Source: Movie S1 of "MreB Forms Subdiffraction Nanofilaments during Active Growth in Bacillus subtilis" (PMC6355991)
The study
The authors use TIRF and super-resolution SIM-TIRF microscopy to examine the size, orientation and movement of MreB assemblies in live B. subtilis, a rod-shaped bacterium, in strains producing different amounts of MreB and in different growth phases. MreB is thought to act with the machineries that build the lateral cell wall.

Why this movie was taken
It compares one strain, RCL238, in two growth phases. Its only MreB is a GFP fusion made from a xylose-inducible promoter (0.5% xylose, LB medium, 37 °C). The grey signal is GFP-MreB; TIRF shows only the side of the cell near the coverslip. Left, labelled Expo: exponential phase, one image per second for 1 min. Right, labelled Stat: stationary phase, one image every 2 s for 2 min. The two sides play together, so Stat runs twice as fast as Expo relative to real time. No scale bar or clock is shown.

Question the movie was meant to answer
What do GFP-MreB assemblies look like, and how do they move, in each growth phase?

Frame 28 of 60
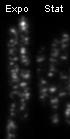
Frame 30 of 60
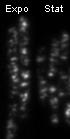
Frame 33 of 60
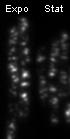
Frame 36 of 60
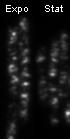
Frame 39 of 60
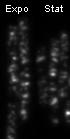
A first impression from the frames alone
A long-lived bar creeps to the far flank, brightens there, then reverses, while its upper neighbour goes the opposite way. Seen: a bar appears at about frame 26 and can be followed for about 30 s, longer than most exponential assemblies here. It drifts toward the far flank until about 46-48 at only about a fortieth of the cell's width per second. It is a bright spot near that flank in 46-49, then moves back inward through 51-58 at a slightly higher rate. During the return, in 54-58, the assembly above it moves the opposite way, so rolling of the cell cannot explain the reversal. Inference: this is a true change of direction or an exchange of leading filament. Its outward speed is in the range the notes assign to stationary movers, so slow, persistent MreB may also exist during growth. Brightening near the flank is the opposite of the dimming expected when a filament curves out of the TIRF field, so recruitment or a second filament is likely there.

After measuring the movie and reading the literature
Creeping, turning MreB bar is probably overlapping assemblies
A bright MreB bar that seems to creep across a growing bacterium and turn back splits into two spots for three seconds on the way out, so it is probably more than one assembly; whether one of them really turns round cannot be resolved, and reversals are already described.

MreB assemblies run round the short axis of B. subtilis, and TIRF shows each only for part of its path. The first reader saw one bar creep outward for about 20 s, brighten at the flank and turn back. This report concerns that one hoop.

First, what speaks against a firm answer. There is no SIM image of this cell, and two objects are not resolved during the turn or return (two spots win in 0 of 8 frames, 49-56). In Movie S2, same strain with SIM, 24 of 116 linked tracks turn, and 10 of the 24 have no second peak nearby, so single-assembly turning is plausible. The linker was not validated.

The motion is real and is not drift or rolling: sideways shift is at most 0.2 px, and the upper neighbour moves at +0.36 px/s in 53-59 while the bar's signal goes inward. But the outward trip is not one slow creep. The centroid reaches 25.5 px at frame 37, steps back to 24.8 and reaches 26.5 at 47. As it steps back, a second peak is seen behind the first, in 3 of 3 frames at 38-40; two other tracks gave 0 of 16. At 41-44 the two are no longer separable (0 of 4), so catching up is inferred, and splitting of one assembly is not excluded. Each pass runs at 0.28-0.42 px/s; only a line through both gives 0.18. At an inferred 80-85 nm per pixel that is 23-35 nm/s, slow but inside the paper's exponential range of about 10-100 nm/s.

The brightening is mainly compaction: peak 104 to 144, width 2.45 to 1.77 px, fitted signal near 2,300, although a row sum rises about 20% to frame 50. Simulated single filaments dim here in all 12 settings and narrow little; a simulated exchange brightens and narrows. In Movie S2 lone turns, 5 of 10 dim, 3 are intermediate and 2 brighten, so brightening favours overlap without proving it.

I put more than one assembly at 0.8, exchange or overlap at the turn at 0.5, and true reversal at 0.42. The cause is untested.

The source paper plots slow movers and shows a TIRF blob holding two filaments, but no passage on reversal was found, and Figs 1-4 and S1-S3 do not show this event. Elsewhere reversal is known: 5% of 100 trajectories, one arguable case in 312 traces, and frequent reversal by single-molecule tracking. The finding is an ordinary, unresolved lane of moving MreB.

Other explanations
1. True reversal of one assembly at 47-49: 0.42. For: one compact spot at 46-49; ellipse fits the return better (0 of 8 for two spots); 10 of 24 SIM turns have no second peak nearby, for example hoop 126 (x 71 to 60 to 67); published reversals. Against: brightening and a 0.7 px width change, although 2 of 10 lone turns also brighten.
2. One slow filament for the whole 30 s: 0.12. For: two spots are not resolved at 41-44 (0 of 4). Against: second peak in 3 of 3 frames at 38-40, backward step, two faster slopes.
3. Splitting or growth of one assembly at 38-40 instead of arrival of another: 0.15 for that step. The pixels do not separate these.
4. Recruitment at the turn: 0.08. Fitted signal is flat, but the row sum rises about 20%.
5. Rolling or drift: 0.02.
6. A long filament cut by the TIRF edge: 0.05; simulated 8 px bars dim slightly and do not narrow enough.

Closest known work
Nearest: PMC7468405 (2020; passages read): in 100 MreB trajectories in B. subtilis, 20% stop-and-go and 5% reversal, citing Olshausen 2013. Same behaviour by TIRF.
PMC11208587 (2024; passages read): single-molecule MreB round the whole circumference often reverses and pauses, 41 nm/s, explained by tug-of-war. Differs: vertical cells and sparse labelling, which avoid the overlap problem here.
PMC5467245 (same group, 2017; passages read): 312 kymograph traces, under 2% pauses, arguably one reversal, 7% crossings.
PMC5854468 (searched): no direction-reversal passage found.
Left as new: nothing established; only the untested idea that an encounter in one hoop triggers the turn.

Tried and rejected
Single-ellipse tracking is unstable after frame 55. One-dimensional one/two/three-spot fits always improve with more spots and do not discriminate. Equal-parameter two-dimensional fits with control tracks replaced them. Deconvolution is illustration only. Drift and rolling rejected. My first draft put more weight on exchange at the turn; the count of lone SIM turns (10 of 24), including 2 that brighten, made me lower it. Pixel size of Movie S1 is not stated: 80-85 nm is inferred from the Fig. 1A bar and cell spacing; with the 64 nm of the group's 2017 set-up speeds would be about 20-25% lower.

